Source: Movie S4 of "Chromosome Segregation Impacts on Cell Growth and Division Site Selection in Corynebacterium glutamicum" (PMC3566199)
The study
The authors follow single C. glutamicum cells by live imaging in microfluidic chambers, which hold cells in one focal plane under a continuous flow of medium. They compare wild type, a DivIVA-mCherry strain, and DivIVA-mCherry strains lacking parA or parB, genes of the chromosome partitioning system. ParB is the protein that binds centromere-like parS sites near the replication origin. This species has no recognisable Min or nucleoid occlusion system.

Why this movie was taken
It shows the parB deletion strain (ΔparB). Red is DivIVA-mCherry, expressed from its native promoter; DivIVA sits at the cell poles and joins the division septum late, so it is used to mark poles and mature septa. The grey image is transmitted light, showing cell outlines. DNA is not labelled. Single panel; BHI medium, 30°C; one image every 5 min for 3 h 40 min (45 frames). No clock or scale bar is visible in the frames supplied.

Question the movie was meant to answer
How do cells without ParB elongate, and when and where along their length do they divide?

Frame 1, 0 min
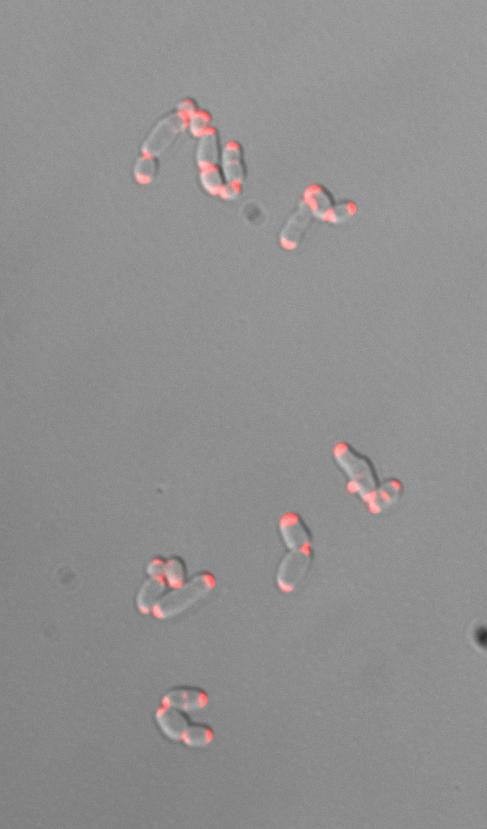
Each rod here is a *C. glutamicum* cell that grows from its tips. In this genus, DivIVA is known to gather at the strongly curved poles and recruit the machinery that inserts new peptidoglycan there, while the side wall stays largely inert. FtsZ starts the septum and DivIVA joins later, so a DivIVA-mCherry band marks a maturing septum that will become two new poles. ParB, bound at parS near the origin, normally links origins to polar DivIVA and, with ParA, moves them apart. Without Min or nucleoid occlusion, chromosome position is a plausible cue for septum placement, and deleting parB tests that.

The population is already heterogeneous at the start. DivIVA caps nearly every pole, often unequally, so the apical growth zones appear to assemble without ParB. Stubby, almost round cells adjoin long rods, as expected if earlier septa formed off-centre, though those divisions were not filmed. One long rod has both poles capped but no DivIVA band, while a short cell in the lowest cluster has a faint band near its middle, so length alone does not predict septation. Many sisters remain joined at an angle, typical of snapping separation. Some of the smallest cells may lack DNA, but DNA is unlabelled.

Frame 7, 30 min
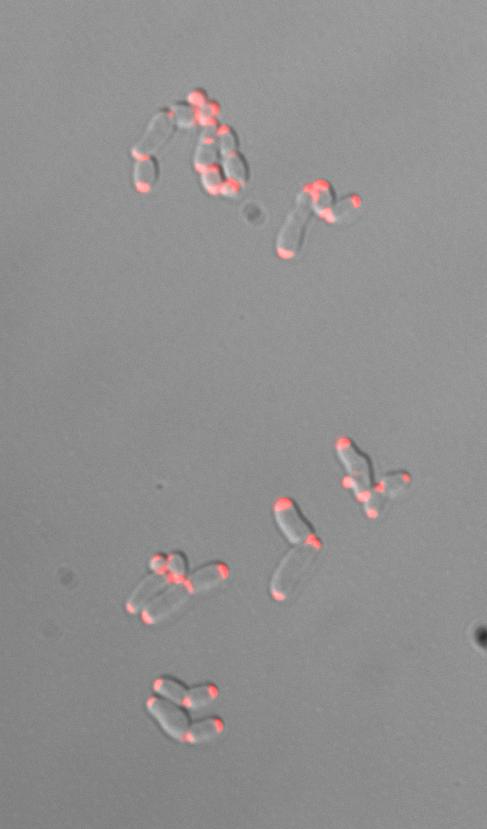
Septa already in progress are being completed, turning DivIVA bands into pairs of new poles. In the lowest cluster, the short cell's near-central band strengthens until 15 min, then its daughters are bent into a V by 20 min. A change that abrupt within one frame fits the outer wall tearing suddenly after slower septum building. DivIVA remains at the joint, so both daughters inherit material for a new growth pole.

The long rod I called unbanded gains a faint band by 10 min and bends there by 30 min, so it was probably just at an earlier, FtsZ-only stage. Its septum lies modestly off-centre, leaving unequal daughters. The long rod in the upper cluster divides more unequally, releasing a short cell from one end. Without ParB, division therefore proceeds but its position varies, possibly following mispositioned chromosomes. The isolated pair elongates markedly without any DivIVA band, showing that growth and septation timing differ between cells.

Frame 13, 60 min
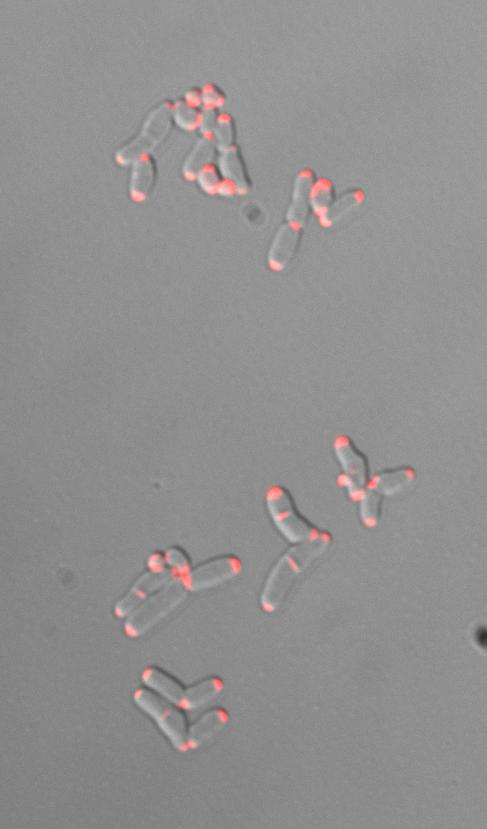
A new round of septation begins while the poles keep extending. Both sisters of the isolated pair gain faint DivIVA bands at 50 min that strengthen by 60 min. They septate almost together despite unequal length, so shared birth timing may matter more than reaching a fixed size. Their bands sit modestly off-centre, one toward the outer pole and the other toward the joint. A rod in the neighbouring cluster also gains an off-centre band, while the longer rod beside it has none.

In the lowest cluster, the longer daughter of the earlier unequal division already has a faint, roughly central band, but its shorter sister does not; unequal inheritance may therefore desynchronise sisters. In the upper right group, a band appearing at about 40 min is followed by abrupt reorientation by 55 min, consistent with snapping.

New poles become active too, as sisters extend past their joints. Some rounded cells barely enlarge, possibly because they lack a complete chromosome.

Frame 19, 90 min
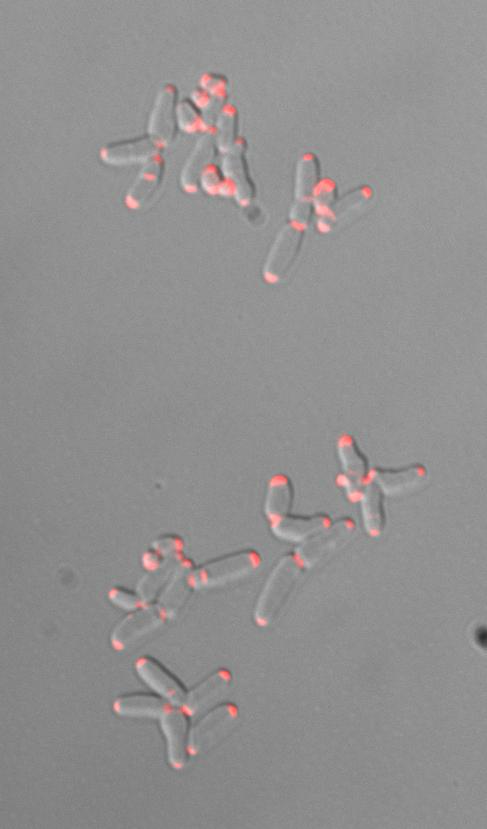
Several septa finish and snap, while new ones form farther from mid-cell. In the isolated pair, both banded sisters bend at their septa between 65 and 70 min, so their synchrony lasts through separation; the upper one splits about 40:60, the lower one nearly equally. The neighbouring rod likewise releases a short daughter. The longer rod beside it, unbanded at 60 min, gains a faint DivIVA band at about 65 min and bends by 85 min, so DivIVA arrives roughly 20 min before this septum splits.

The most telling cell is that cluster's right-hand rod: a band emerges at 75–80 min and strengthens close to its joint-side pole, about a fifth of the way along the rod, marking off a very small compartment. The upper left rod of the lowest cluster gains a fainter band by 85–90 min, about a third of the way from its joint. Polar DivIVA is therefore not enough to exclude nearby septation. Without ParB, chromosomes probably fail to occupy both cell ends reliably, leaving DNA-poor space where a septum can form; with DNA unlabelled, such a septum could instead be cutting through a chromosome.

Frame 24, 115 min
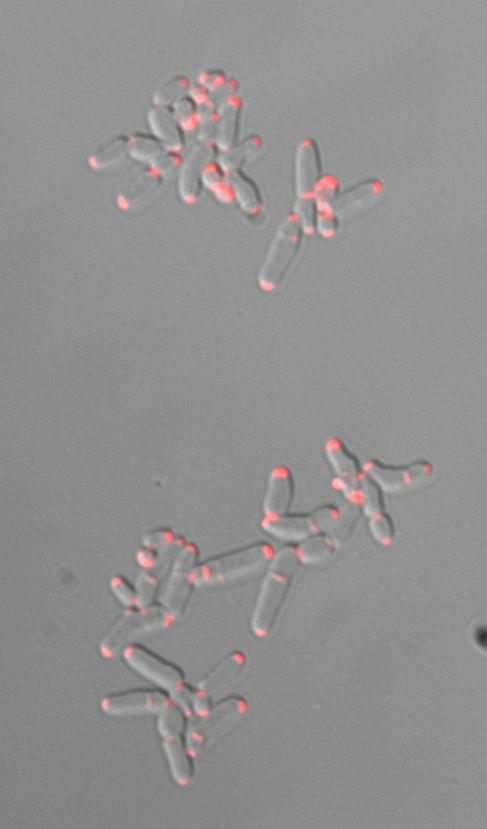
The cells enter another division round, with septa forming anywhere from near mid-cell to close to either pole. The four daughters born at 65–70 min in the former isolated pair are no longer in step: two sisters gain DivIVA bands at about 105 min and a third daughter by 110, while the outermost still has none at 115. The shorter of the two sisters bends at its septum by 115 min and the longer is still joined. A shared birth time therefore does not fix when DivIVA reaches the septum.

In the lowest cluster, the upper left rod buckles by 100 min at the septum a third of the way from its joint. Both right-hand rods there gain bands at about 95–105 min, only a quarter of the way from their joints, and one has cut off a tiny cell by 115. In the right-hand group a short distal cell bends away by about 110 min, so the displacement seems not to be tied to one pole's age.

The roughly 20 min between DivIVA arrival and snapping that I gave earlier is not general: the upper left rod took about 10–15 min, whereas the near-polar septum in the neighbouring cluster remains unsnapped after 35 min, even as its rod elongates. Chromosome trapped in the septum, or slow outer wall cleavage, could explain this delay.

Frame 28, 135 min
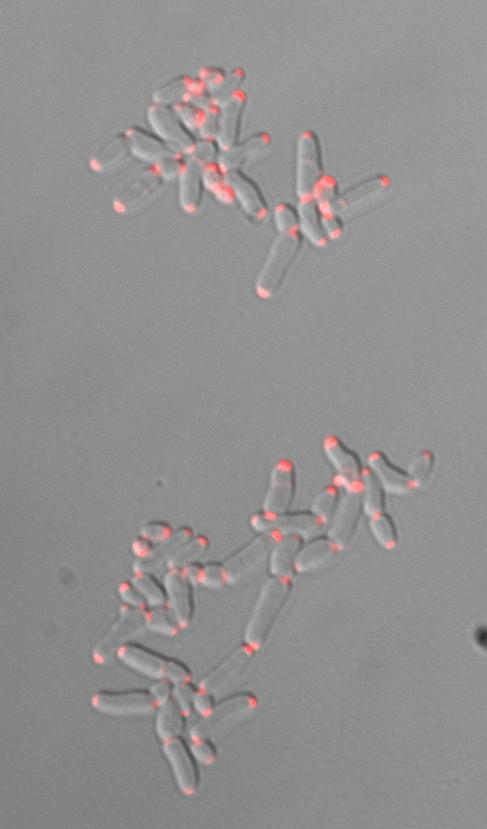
Some cells now build septa faster than they finish them. In the neighbouring cluster, the right-hand rod lays down a second DivIVA band just inward of its stalled near-polar septum, faint at 115 min and distinct by 120, before the first has split. The first kinks at 125 min, some 45–50 min after DivIVA arrived there, and the second by 135, cutting off two tiny compartments in series. A septum whose wall has not yet torn evidently does not block another close by. The first may already have been sealed, making the rest of the rod an independent cell; either way that end is probably DNA-poor and permissive.

The upright rod beside it and the lower-left rod kink at their septa between 130 and 135 min, as the second septum does, although the lower-left rod's band appeared only at about 120 min. Cells joined and pressed together may trigger one another's wall rupture, as reported for Streptomyces chains (PMC4999543), or this is coincidence.

Off-centre septa also release short cells in the lowest and right-hand groups. The longer sister I called still joined bends by 120 min, so that pair's desynchrony was only about five minutes. By 135 min its upper relative, the last of the four daughters, shows a faint band about two-fifths of the way from its outer pole.

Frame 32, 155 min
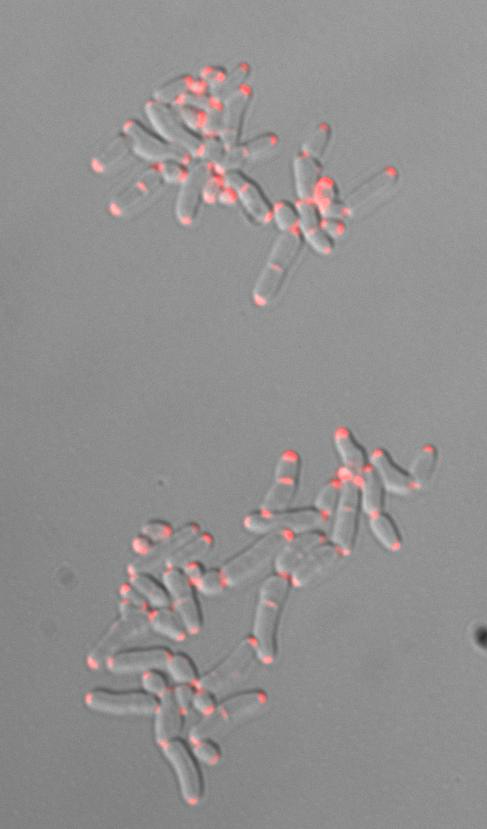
A broad new wave of septation starts, and septum position still differs from cell to cell. DivIVA bands appear in the long rod of the former isolated pair by 145 min, about two-fifths of the way from its joint-side pole, in the lower-left cluster's upright rod at 145, and in the right-hand chain's rod and the upper colony's lowest rod around 150. That last band lies near mid-cell, so ParB loss makes placement unreliable rather than always polar. In the long rod, transmitted light shows a faint cross-wall at 140 min, one frame before DivIVA, consistent with DivIVA joining a septum already under construction.

Maturation time also varies. The upper colony's upright rod gains DivIVA by 140 min and bends by 150, whereas the upper relative's band strengthens for 20 min without a clear snap.

The long rod's tip, pressed against another cell's tip, slips past it by 145 and the rod bows, as expected when elongating cells push on each other. The small rounded cells barely enlarge despite retaining bright DivIVA, so polar DivIVA alone does not ensure growth; missing or incomplete chromosomes are a likely but untested cause.

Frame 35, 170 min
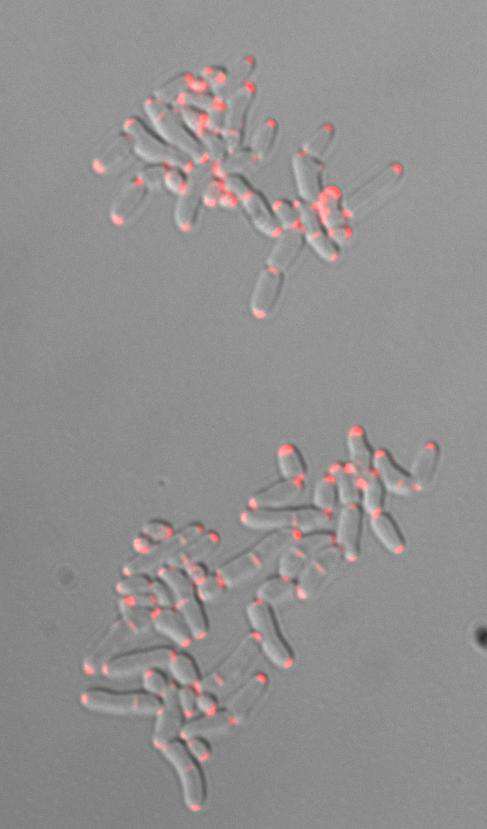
The bands of the last wave become separated cells, while neighbours start their next septa. The long rod of the former isolated pair bends by 160 min, about 15 min after DivIVA arrived, leaving a joint-side cell and a sister about half as long again. Its upper relative snaps only by 165 min, about 30 min after its band first appeared, so that septum was slow rather than abandoned. The right-hand chain's rod separates by 165 min and the upper colony's lowest rod by 170. Strong DivIVA accumulation therefore does not set the moment of wall rupture; final septum closure or outer wall cleavage probably does.

New DivIVA bands appear at 160–165 min in the two rods lying side by side and in the long rod next to them, near mid-cell in the latter, where a cross-wall is already faintly visible at 160 and DivIVA joins by 165. The lowest cluster's leftmost rod instead gains one about a third of the way from its joint. ParB loss thus still permits central septa, as if some chromosomes segregate adequately by chance, but DNA is unlabelled.

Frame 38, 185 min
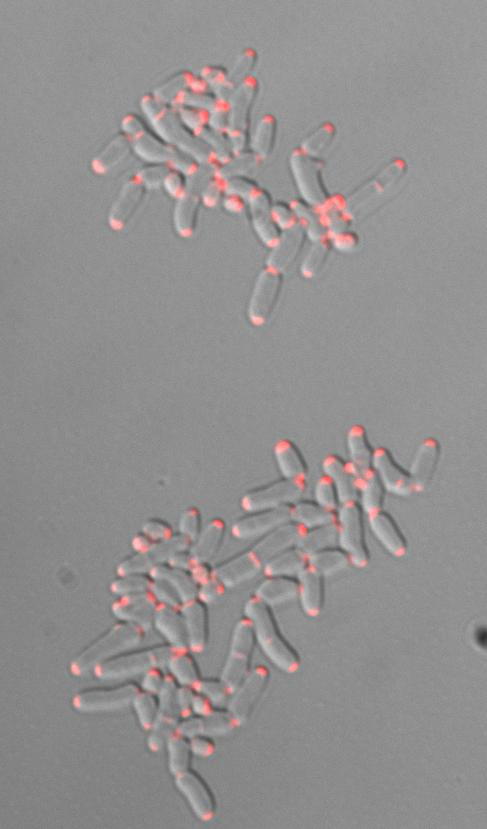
The last wave's septa now split, often in neighbouring cells almost together. The two banded rods at the upper edge of the lower-left cluster splay apart by 180 min. The side-by-side rods bend by 180 and 185, about 20 min after DivIVA arrived. Crowding may help tear walls already weakened at the septum, but similar birth times would give the same pattern.

Off-centre septa in two left-hand rods split by 175: the lowest cluster's leftmost rod releases a short cell, and a rod just above it loses a small joint-side end.

The lowest cluster's slanting rod starts a second septum before finishing its first. Transmitted light shows a cross-wall in its outer part by 175–180 min, while the first septum, nearer the joint and banded with DivIVA since about 160–165, is still unsplit. By 185 the first has snapped and DivIVA has joined the second, near the middle of the larger daughter. The first septum was probably sealed before its wall tore, so the daughter began its own cycle early. DivIVA came 5–10 min after the cross-wall, so it marks a late stage of septation here.

New bands also appear at about 180 min in the bowed rod and in the upper colony's outlying right-hand rod.

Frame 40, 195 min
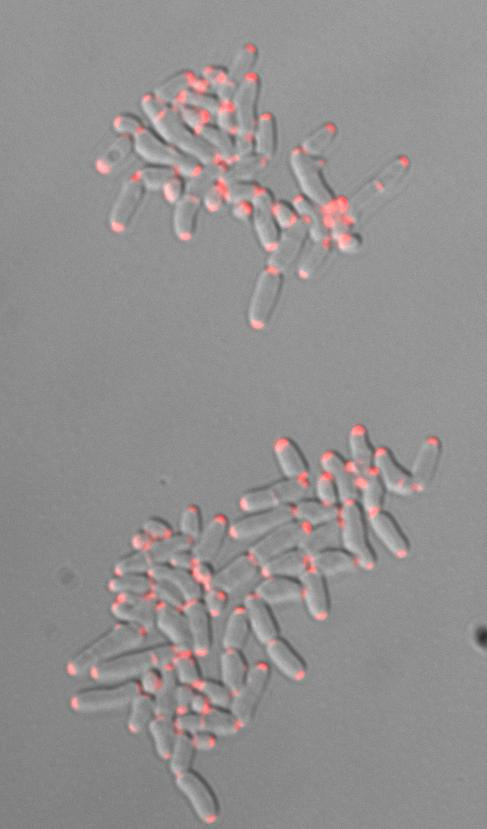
Neighbouring septa finish together while others of similar age stay shut. The bowed rod and the upright rod beside it, the larger daughter of the lowest cluster's slanting rod, both kink at their DivIVA bands by 190 min. The bowed rod splits 5–15 min after DivIVA arrived, while its band is still faint. The upright rod splits within 10 min of DivIVA's arrival although it is nearly straight, so bending is not needed; its cross-wall had been visible since about 175, and septum age probably matters more. The upper colony's outlying rod gained its band in the same period, yet remains straight at 195 min with a sharper band. The brightly banded rod bridging the two lower groups divides near its middle by 195, its halves slipping out of line.

Placement remains irregular. In the upper colony a long diagonal rod keeps an unsplit band close to its outer pole, marking off a small compartment probably poor in DNA, while its neighbour splits at a similar outer septum by 190. A faint new band appears by 195 in the left-pointing rod of the right-hand group, so the next septations are already beginning while the last ones finish.

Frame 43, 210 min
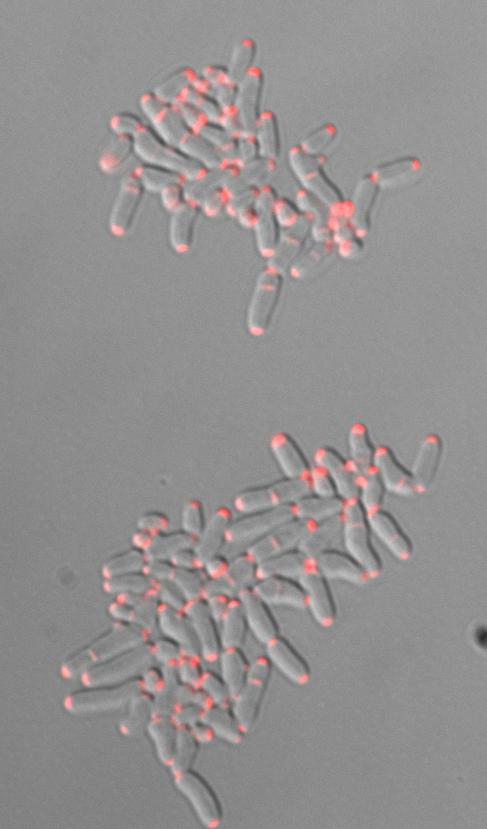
Another wave of septa is being assembled, while an earlier septum shows that wall rupture does not need crowding. The upper colony's outlying rod, straight at 195 min, folds sharply at its DivIVA band by 200, about 20 min after the band appeared, although no neighbour presses on its outer half. Stress within its own wall is probably enough, which weakens my suggestion that crowding helps tear the septum.

DivIVA bands then appear or strengthen at varied positions. The slanting rod of the lower-left group gains a faint band by 200 min, clear by 205, about a third of the way from its outer pole. A rod at that group's right edge gains one nearer its outer pole, and the upper colony's lowest rod gains one toward its joint. Two bridging rods gain fainter bands by 210.

The slanting rod's two similarly long neighbours keep extending without bands, so length still does not predict septation. Irregular chromosome segregation could explain both position and timing, but DNA is unlabelled.

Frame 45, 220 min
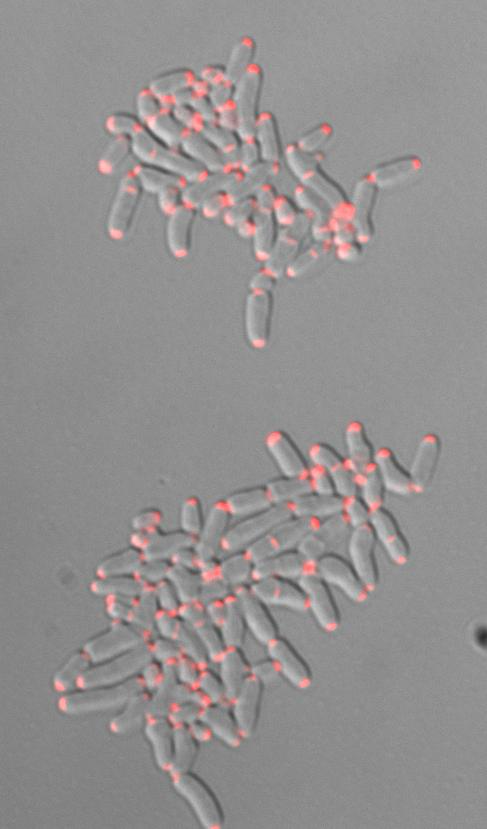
The wave of septa described at 210 min now turns into separated cells, most of them unequal. The lower-left group's slanting rod kinks at its band by 215 min, about 15 min after DivIVA arrived, freeing a short outer cell. Between 215 and 220 the short outer cell of the right-edge rod swings sideways, the upper colony's lowest rod pinches off a short joint-side cell, and the right-hand group's left-pointing rod splits nearer its middle, about 25 min after its band appeared. The two bridging rods keep sharper but unsplit bands, while the slanting rod's long neighbours remain unbanded.

To the end, then, cells without ParB elongate and divide, but septum position, timing and maturation vary widely. Polar growth evidently does not require ParB, whereas reliable septum placement probably depends on ordered chromosome segregation. Whether the small cells lack DNA, or septa cut through it, cannot be judged without a DNA label.

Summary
*C. glutamicum* is known to elongate where polar DivIVA recruits wall-building enzymes. FtsZ-led septation then divides the rod, and DivIVA joins the septum late, marking two future poles. Here, cells lacking ParB kept DivIVA at nearly every pole and grew from about two dozen cells to over a hundred in 220 min, colony area doubling roughly every 90 min. Insertion at the poles is inferred, because new wall was unlabelled.

Short and long cells already coexisted at 0 min. Successive rounds of septation were only partly synchronous: sisters in the isolated pair gained DivIVA together at 50 min and bent apart by 65–70, but their four daughters gained bands anywhere from 105 to 135 min. From 75 min some septa formed very near poles, and by 135 one rod had cut off two tiny compartments in series. Near-central septa also continued, as at 150–165 min. Daughters usually snapped abruptly into a V, anywhere from about 10 to 50 min after DivIVA appeared. Most late divisions, at 215–220 min, were unequal.

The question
Cells without ParB elongate as rods with DivIVA-capped poles. They divide anywhere from near mid-cell to beside either pole, at no consistent length or interval. Thirteen septa measured here, chosen from those described, lay 20–48% of rod length from the nearer pole; twelve in the companion movie of DivIVA-mCherry cells with ParB lay at 45–50%. That colony also doubled its area faster, in about 67 min. Some long rods stay unbanded while shorter cells septate, as at 210–220 min.

The movie answers where and when mature septa appear clearly, but explains the pattern only partly. DivIVA misses early septa: in three rods transmitted light showed a cross-wall 5–10 min before DivIVA arrived (140–145, 160–165 and 175–185 min). Crowding obscures late lineages. Irregular chromosome positioning is a plausible cause, since losing ParAB is reported to leave about 20% of cells without DNA (PMC7083940), but it is untested here without labelled DNA.

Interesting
Some rods start a second septum before splitting at the first (115–125 and 175–180 min). Either the first is already sealed, making the daughter independent, or one unsealed compartment permits two septa. The sequence is clear, its meaning uncertain. Bleaching cytoplasmic GFP on one side would test sealing, and tagged FtsZ would time initiation.

Small rounded cells barely enlarge yet keep bright DivIVA through much of the movie. They may lack a complete chromosome, so DivIVA persists without sustained growth. I am fairly sure of the weak growth, but the cause is a guess. A DNA label plus fluorescent D-amino acids would show whether they carry DNA and build wall.

Time from DivIVA arrival to snapping varies widely, and the outlying rod folded by 200 min without a neighbour pressing its outer half. The snap itself is known to be a mechanical rupture lasting about 10 ms in this species (PMC4999543), so the variation must lie in the steps before it. Trapped DNA or variable wall cleavage could set the delay. Faster imaging with DNA and membrane labels, and mutants in wall hydrolases, could separate these causes.

